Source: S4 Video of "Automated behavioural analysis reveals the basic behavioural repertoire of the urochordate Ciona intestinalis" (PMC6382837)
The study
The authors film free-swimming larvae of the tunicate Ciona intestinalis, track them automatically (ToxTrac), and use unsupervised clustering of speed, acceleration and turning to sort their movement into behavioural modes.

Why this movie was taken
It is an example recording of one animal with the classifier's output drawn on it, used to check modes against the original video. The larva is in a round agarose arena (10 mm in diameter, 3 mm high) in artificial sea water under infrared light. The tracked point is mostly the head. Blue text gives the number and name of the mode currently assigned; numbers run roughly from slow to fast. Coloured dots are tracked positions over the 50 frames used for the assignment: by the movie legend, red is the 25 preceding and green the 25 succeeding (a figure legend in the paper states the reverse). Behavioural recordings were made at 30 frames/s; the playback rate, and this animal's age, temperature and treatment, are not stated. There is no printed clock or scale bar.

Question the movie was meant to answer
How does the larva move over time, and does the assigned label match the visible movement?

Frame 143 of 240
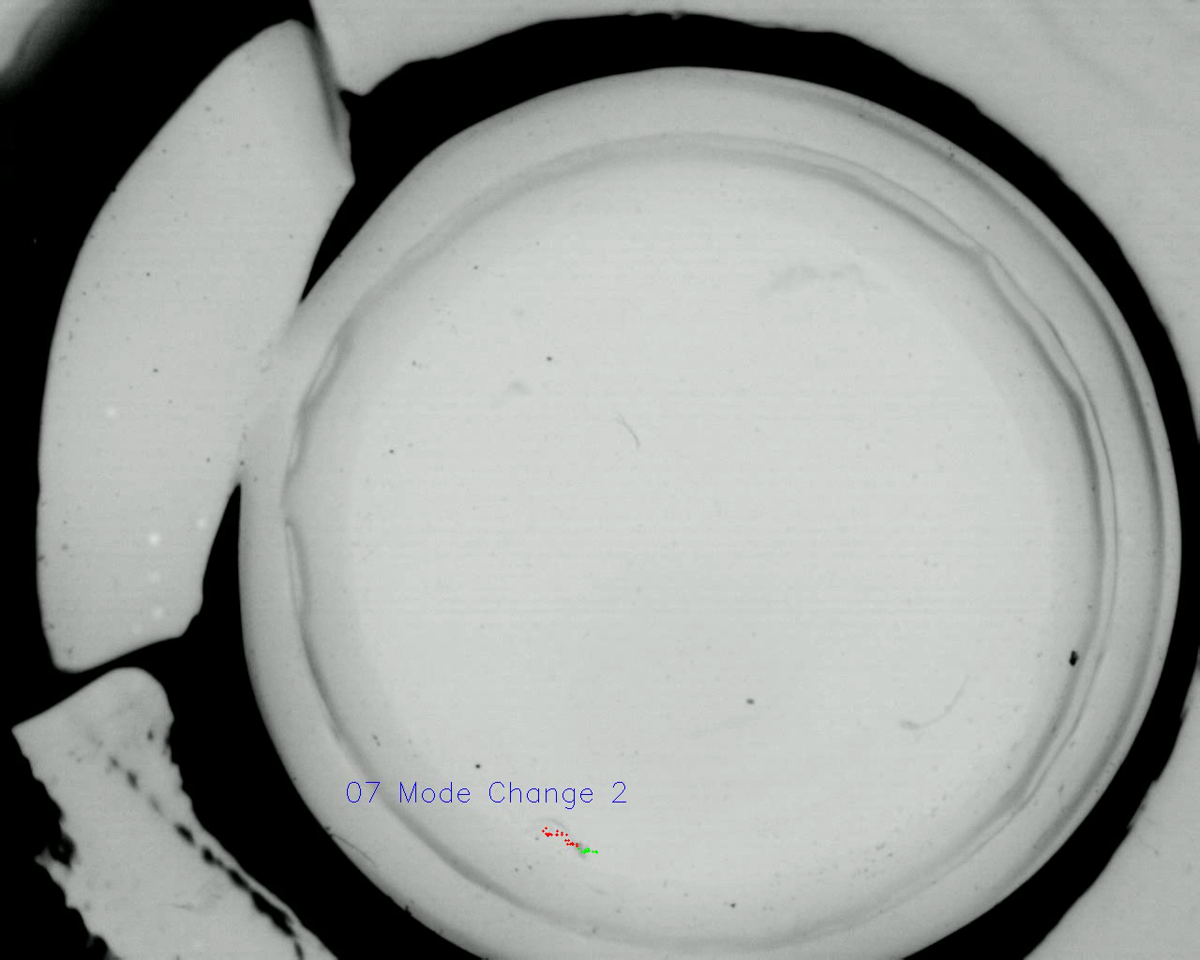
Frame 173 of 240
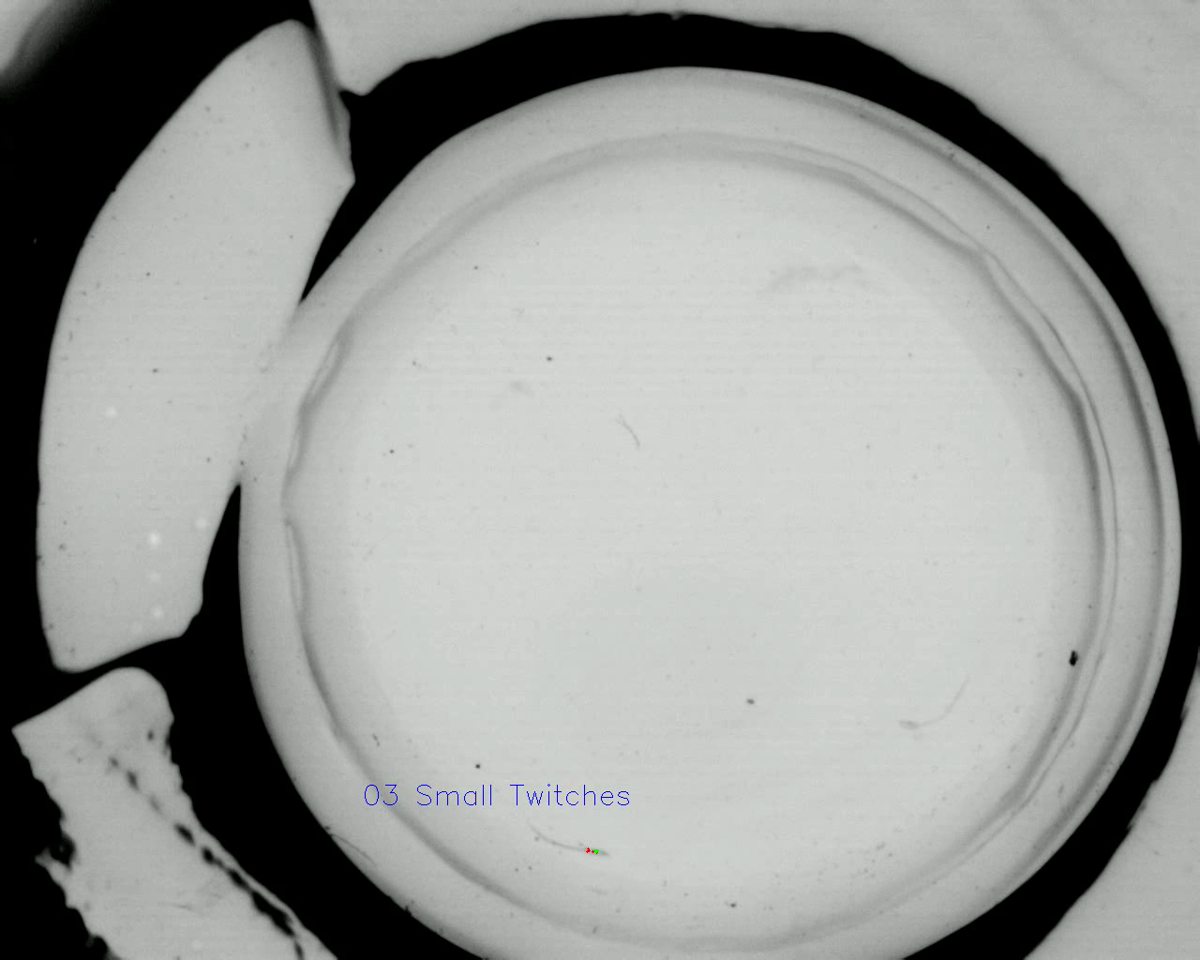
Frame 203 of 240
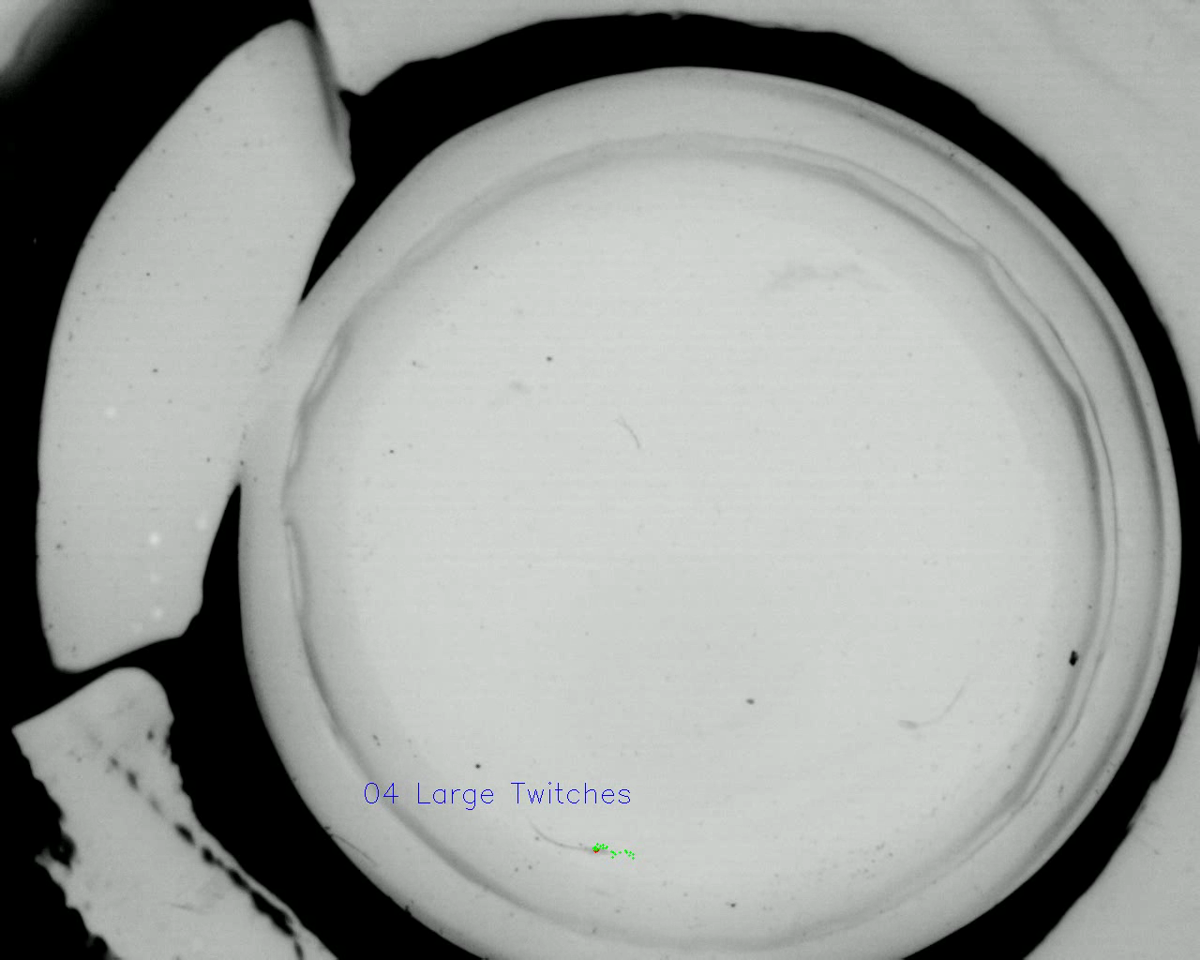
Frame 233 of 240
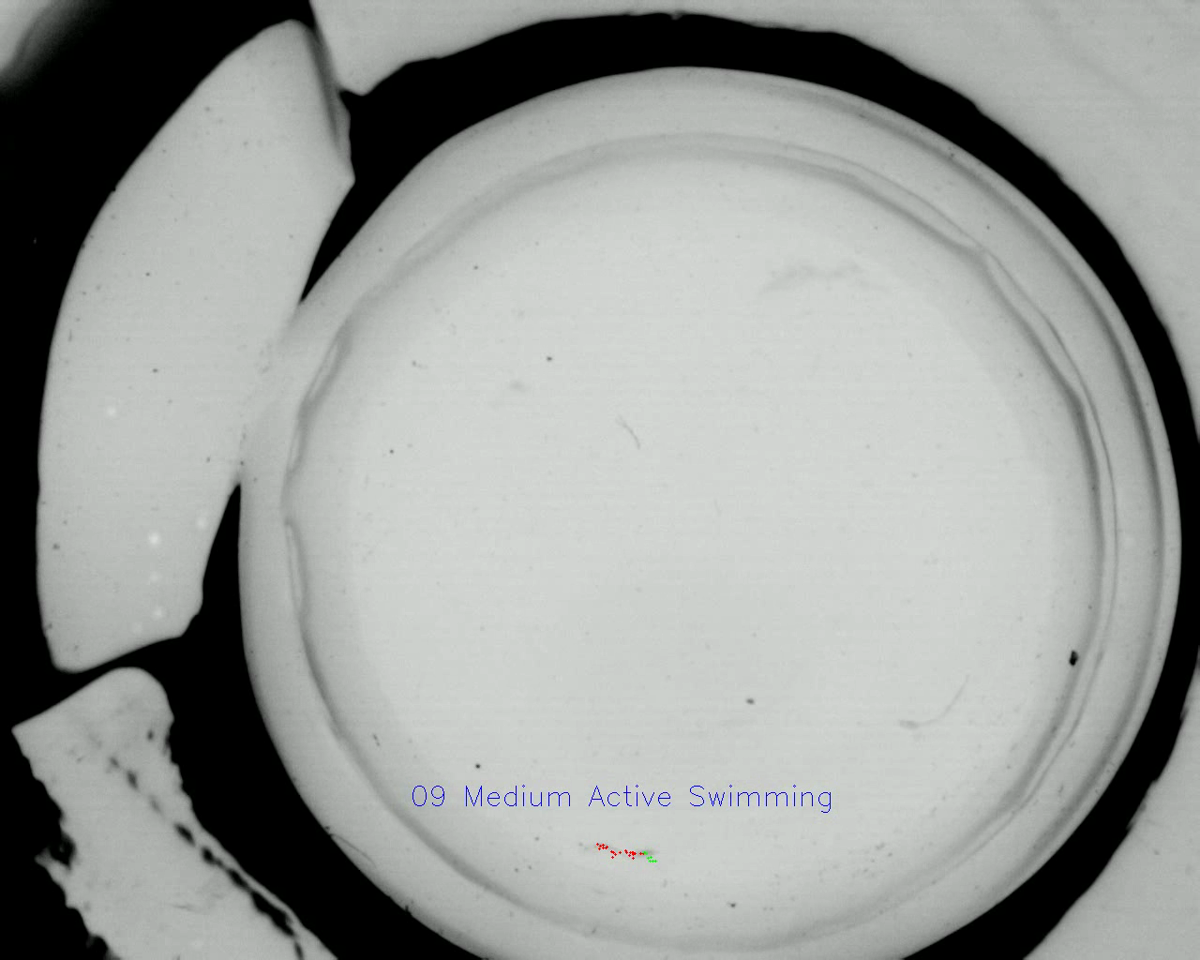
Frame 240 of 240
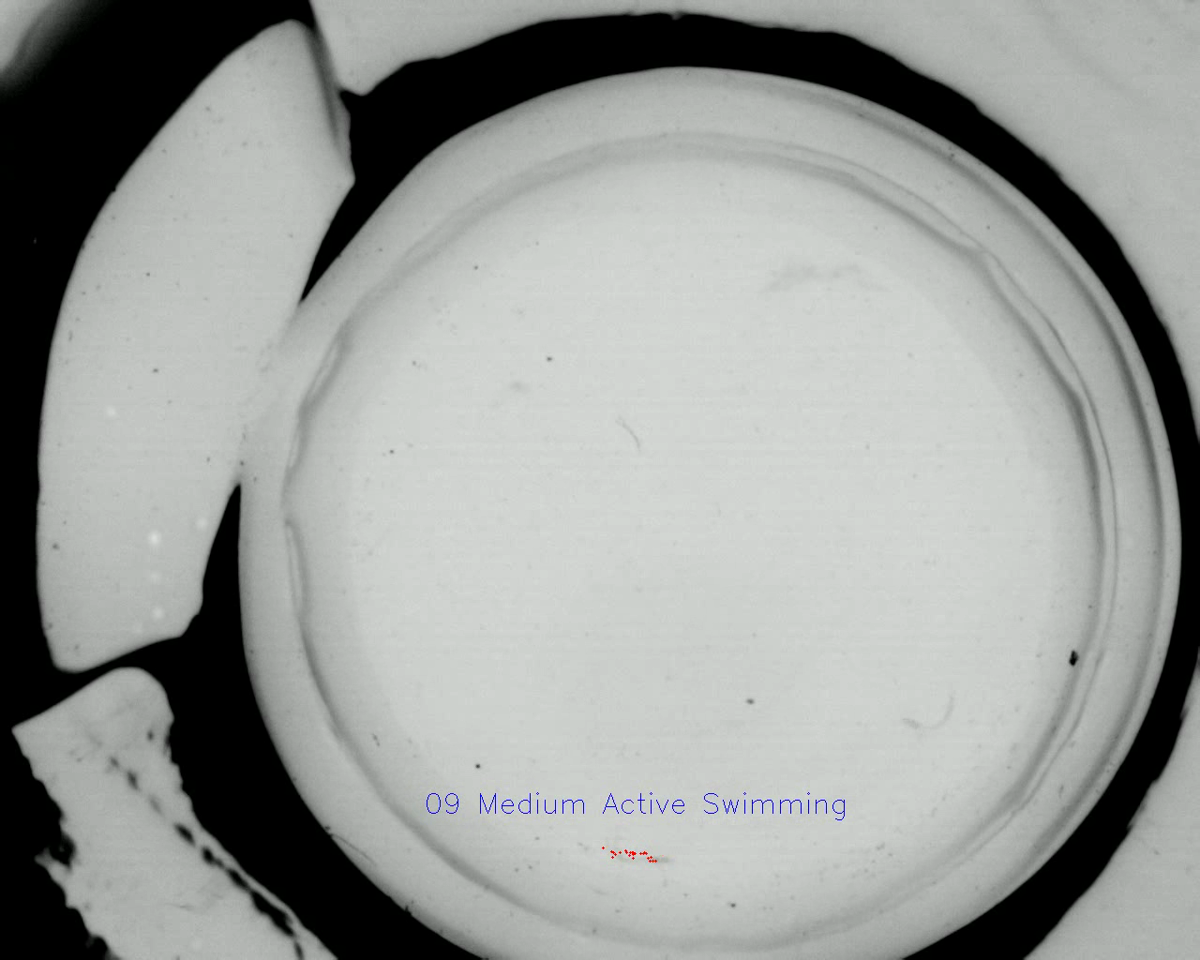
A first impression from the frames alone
Tail bends and trunk swings for about a third of a second before the larva travels. Seen: the tail leaves its resting curve first, the trunk and head swing sideways with almost no forward gain, then the tail reverses and travel begins. Inference: bout onset may have a preparatory phase (slow one-sided contraction, reorientation or lift-off from the floor) before alternating drive gives thrust. The order is clear, but it is one restart in one animal and the cause is open.

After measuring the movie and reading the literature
Larva's tail bends before it swims off
In one start from rest, this sea-squirt larva bent its tail strongly to the same side three times in about a quarter of a second, with little forward progress, before the tail swung the other way and the animal swam off; a second start, in another movie, also showed delayed travel but was less clearly one-sided.

The decisive tests, high-speed film of many restarts and recording of motor drive, cannot be made from these files, so the proposed preparatory phase remains untested.

Ciona larvae swim by bending the tail alternately left and right. This larva lies still with a shallow tail curve from about frame 153 to 203, then starts again. The tail bends strongly at 205, 207 and 210, always to the side of its resting curve, relaxes between, and first reverses at 211. The body midpoint advances about 0.9 px/frame to 213 and 2.2 afterwards; back-extrapolated travel begins near 208. So there is a delay of 4-10 frames with reduced gain, not none. Tail and trunk change together within the resolution, so the first reader's order is not established.

How secure is the one-sidedness? Only three of the seven frames exceed resting curvature. One-signed windows of seven are rare in swimming (0 of 138 here, 1 of 114 in S5), but runs of six or more occur in 4 of 70 and 2 of 53 runs, and the window was chosen after the fact. Ciona beats at 10-40 Hz, above the 15 Hz limit, so aliasing remains a serious rival.

S5 holds the only other restart found. Tail bending again precedes faster travel (2 of 2), but the bends change sign at 152, so clear one-sidedness is 1 of 2. There the tail starts nearly straight, and travel rises only about ten frames after the first opposite bends. The main larva is also one-sided just before it stops (145-151). S3 bends mostly one way without leaving, though often more slowly. One-sided bending is therefore not specific to departure.

A single slow contraction fits the main event poorly, because the tail bends and relaxes repeatedly. Repeated one-sided flicks leading into alternating swimming fit best, at about 55%. Cause, depth, age and treatment are unknown.

The source paper names twitches, flicks and mode changes and plots head traces in Figure 1g; Figures 2-8 and supplementary figure pages stayed unopened, with no calls left. The nearest paper, PMC9352054, reports that wild-type larvae leave gliding for beating preferentially through asymmetric swimming. PMC5140270 describes flicks near 10 Hz, repeated to one side. What is left is the frame-level order in one restart: a new case of a known kind, of modest interest.

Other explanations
(1) Alternating beats at full rate, aliased at 30 frames/s: about 28%. For: published rates 10-40 Hz exceed the 15 Hz limit; 206-209 are motion-blurred; one-signed runs of 6 occur in steady swimming. Against: steady swimming seldom gives 7-frame one-signed windows (0 of 138; 1 of 114). Not excluded.
(2) Ordinary build-up, in which early weak or irregular strokes give little thrust: about 10%. For: S5 travel lags even after two-sided bends. Against: does not by itself explain three bends on one side in main.
(3) Lift-off, adhesion release or reorientation at floor or wall: about 5%. No depth view; S5 starts from a glide, so release is not needed there.
(4) A single slow one-sided contraction: not supported in main (tightens and relaxes between frames), though 148-151 in S5 is a smoother first bend.
(5) Overlay, codec or repeated-frame artefact: excluded for the gross shape change; fit noise in single sagitta values remains. About 2%.

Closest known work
Nearest: PMC9352054 (opened at passages; it refers to the source paper as 'our findings'). Wild-type exit from gliding to beating 'preferentially occurs through cluster 3, which is characterized by an asymmetrical swimming movement'; unilateral flicking in low-activity states. Same: asymmetric movement between quiet and beating. Left as new: only the frame-by-frame order and the 4-10 frame delay in one restart from rest.
PMC5140270 (opened at passages): flicks ~10 Hz, spontaneous swimming ~33 Hz, Video 8 repeated flicks to the same side. Differs: not tied to bout onset in passages read.
PMC2822779 (opened at passages): alternation at 12.24 Hz per side in tethered intact larvae; knockdown of the glycine receptor gives unilateral flicks without progressive swimming. Differs: perturbed animals.
PMC9880257 (opened at passages): unilateral flicks precede alternating swimming in development; not bout onset.
PMC7596717 (opened at passages): calcium and tail movement; not sidedness at onset.

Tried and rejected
Tail-before-trunk timing by frame difference: no order resolved. Head dots alone as onset clock: sparse and shifted by head swing. Whole-body centroid: jumps when dots cover the trunk or faint tail is lost. Ridge height at fixed distances: fails when the tail tip fades. First crop missed the larva. S3 measuring box and close view both cut off the head and trunk, so S3 sagitta is tail only and its centroid range does not test travel; lack of travel rests on 16 frames of a check. My earlier statement that S5 repeats the one-sided pattern was too strong (sign breaks at 152) and is withdrawn, as is the claim that novelty is fully 'already known'.

